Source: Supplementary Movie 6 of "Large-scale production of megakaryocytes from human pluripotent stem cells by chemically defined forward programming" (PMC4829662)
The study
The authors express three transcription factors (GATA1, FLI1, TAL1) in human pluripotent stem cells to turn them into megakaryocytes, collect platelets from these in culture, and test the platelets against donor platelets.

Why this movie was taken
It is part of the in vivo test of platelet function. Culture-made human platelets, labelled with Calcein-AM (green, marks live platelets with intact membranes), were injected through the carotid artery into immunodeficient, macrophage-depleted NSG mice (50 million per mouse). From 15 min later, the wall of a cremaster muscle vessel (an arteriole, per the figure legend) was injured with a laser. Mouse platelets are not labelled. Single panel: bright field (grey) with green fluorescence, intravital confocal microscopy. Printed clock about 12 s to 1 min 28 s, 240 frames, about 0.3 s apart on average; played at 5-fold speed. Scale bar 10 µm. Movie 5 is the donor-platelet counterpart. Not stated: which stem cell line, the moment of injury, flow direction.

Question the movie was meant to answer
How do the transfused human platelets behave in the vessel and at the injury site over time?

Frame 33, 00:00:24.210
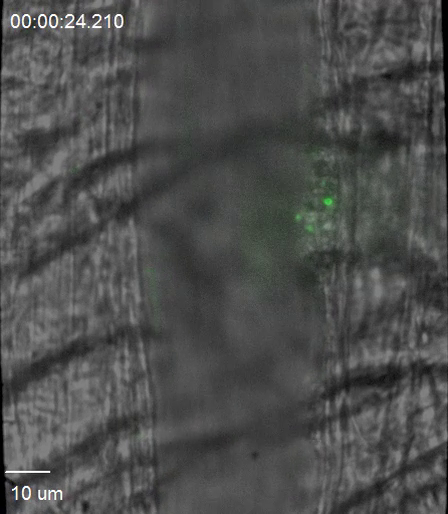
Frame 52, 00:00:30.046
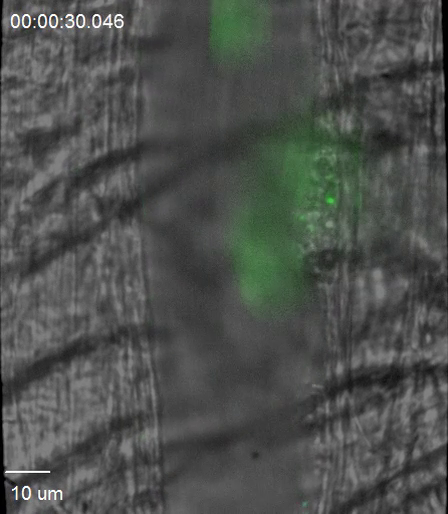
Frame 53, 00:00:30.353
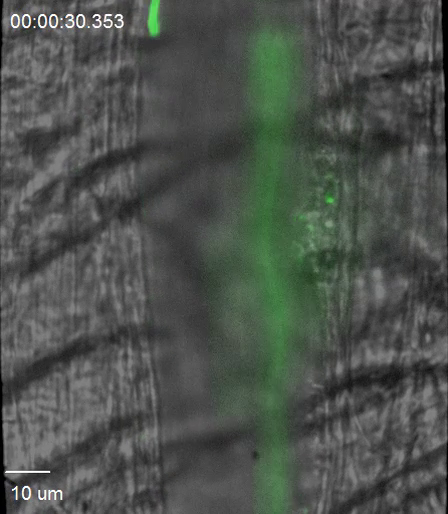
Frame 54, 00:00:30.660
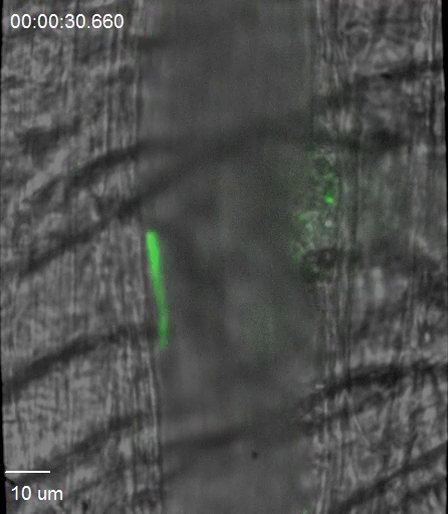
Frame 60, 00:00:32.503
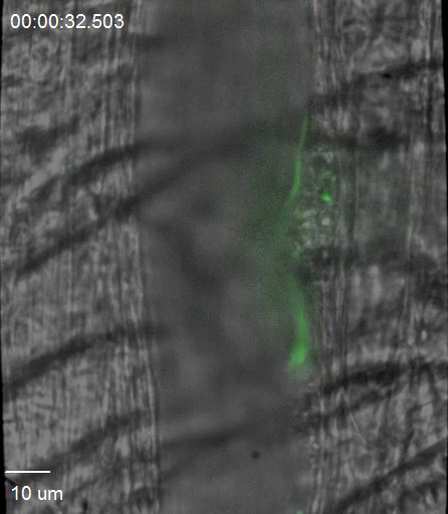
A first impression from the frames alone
The injured ring of arteriole does not constrict, even on its uninjured side. Seen: after the injury the lumen narrows above and below the plug, while at plug level it stays wide (about 36 µm at the end by the notes, against about 21-31 µm elsewhere). The final outline is barrel-like, with the opposite wall also bowed outward at that level. Established: arteriolar smooth muscle cells wrap around the vessel, so damage at one side can disable a whole hoop. Inference: either the laser paralysed those hoops, or injury-released ATP/ADP or nitric oxide relaxed the local ring while neighbours contracted. This would place the plug in a wide, lower-shear pocket between two narrowings, which could affect who gets captured.

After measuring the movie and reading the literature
Laser-hit stretch of vessel fails to narrow
In one small muscle artery filmed through a laser injury, the stretches above and below the wound narrowed by roughly a quarter to a third in 75 seconds, while the wounded stretch stayed nearly as wide as before; why is untested.

The limits come first. This is one injury in one vessel with a usable before-and-after record. Nothing in the movie reports muscle damage, so the cause is inferred, and 2 s of baseline cannot show that the laser set off the narrowing.

An arteriole is wrapped by a single layer of muscle whose tension keeps it narrower than pressure alone would make it (established). The first reader saw that after laser injury this vessel narrowed everywhere except at the wound, and proposed that the ring of muscle there had been disabled.

The observation holds. The laser fell in a clock gap between frames 8 and 9, after which the plug is present. The lumen was nearly straight before, 36-40 µm throughout. By the end it was about 26 µm at the top and 22-24 µm near the bottom, but 35-40 µm beside the plug. Tracking of wall texture agrees: within 1 µm of baseline at plug level, about 3.4-5.3 µm narrower in most of the flanks. Tissue sharpness is steady, so focus is an unlikely cause.

The sparing is strong but not total. Corrected for tissue drift, the unhit wall at plug level moved inward by about 1 µm and ended near 0.5 µm, against mostly 2-3 µm in the flanks. Open lumen at the plug also dipped in mid-movie and recovered.

On mechanism, the vessel widened by 1.3 µm at plug level across the laser gap, beyond all 36 placebo steps. Most of that is the hit wall, where the plug forms. The unhit wall's share barely exceeds ordinary fluctuation and peaks upstream of the plug. Weakened muscle tone is my first choice, at about 50%. A relaxing signal from the wound, or mechanical splinting by plug and swollen wall, remain live.

Movie 5, with donor platelets, shows a similar barrel, but fixed from its first frame and without a baseline. It is compatible, not a replication.

The source paper does not discuss vessel diameter. Its Fig. 6i still from Movie 5 shows the shape without comment, and the supplement covers no in vivo work. The nearest published finding is in brain capillaries, where a laser-injured stretch dilates and upstream vessels constrict over days. What is left as new is modest: an arteriole, within seconds, in a standard clotting test. I found no open report of it, but the search was limited. The suggestion that the plug sits in slower shear is arithmetic, and any effect on platelet capture is untested.

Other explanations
1. Local relaxing signal (nitric oxide, ATP/ADP, platelet products), about 22%. For: the unhit wall first moved in and then relaxed from about the middle of the movie, as a building signal might cause. Against: early widening is already present in the first frame after the laser; but that is mostly the hit wall. Not excluded.
2. Mechanical splinting or pushing by plug, swollen wall, leaked fluid or heat-stiffened wall, about 20%. For: hit wall is thickened, granular, and shifts 3-5 px outward where the plug forms. Against: does not simply explain the unhit wall staying out; stiffening of the whole ring is not excluded.
3. Tilt, focus or uneven tissue anchoring, about 8%. Against: straight start, steady tissue sharpness. There is no z-stack.
4. Flank constriction independent of the laser (vasomotion, exposure): compatible with any of the above; cannot be tested with 2 s of baseline.
Pre-existing shape is excluded for Movie 6, not for Movie 5.

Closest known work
Nearest: PMC11406265 (opened). Laser injury of brain capillaries: the stretch without pericytes dilates to 117.5% of baseline, and upstream transition vessels constrict. Same: local loss of tone at a laser site with constriction elsewhere. Differs: brain capillaries, separate vessels, days to weeks.
PMC9205398 (opened): single-pericyte ablation gives dilation where coverage is lost. Differs: capillary, no flank constriction or clot.
PMC9547063 (abstract only): focal pericyte loss dilates capillaries.
PMC8339585 (opened): arteriole muscle layer and tone; background only.
PMC8913794 (opened): laser thrombosis in mesenteric veins; no matching passage.
PMC7176859 (opened by keyword): cremaster laser thrombosis; no mention of constriction or diameter.
Left as new: one arteriole, within seconds, in the cremaster thrombosis assay, sparing the injured stretch between narrowing flanks.

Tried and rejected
My first draft leaned on an immediate outward jump of BOTH walls. A placebo test (36 steps) keeps the widening as a whole but not a clear jump of the unhit wall, so I lowered the probability. My first draft also said the unhit wall stayed put at plug level; corrected for tissue drift it moved in by 0.5-1 µm. Fixed-template tracking saturates after about frame 24 from tissue sway; chained tracking used instead. Edge band rows 445-480 is contaminated by a dust speck and dropped. Movie 5 rejected as a repeat of the process. Five searches on arteriole laser or wall injury with vasoconstriction found no direct precedent, in open papers only; a search on laser-induced arterial contraction found nothing relevant.

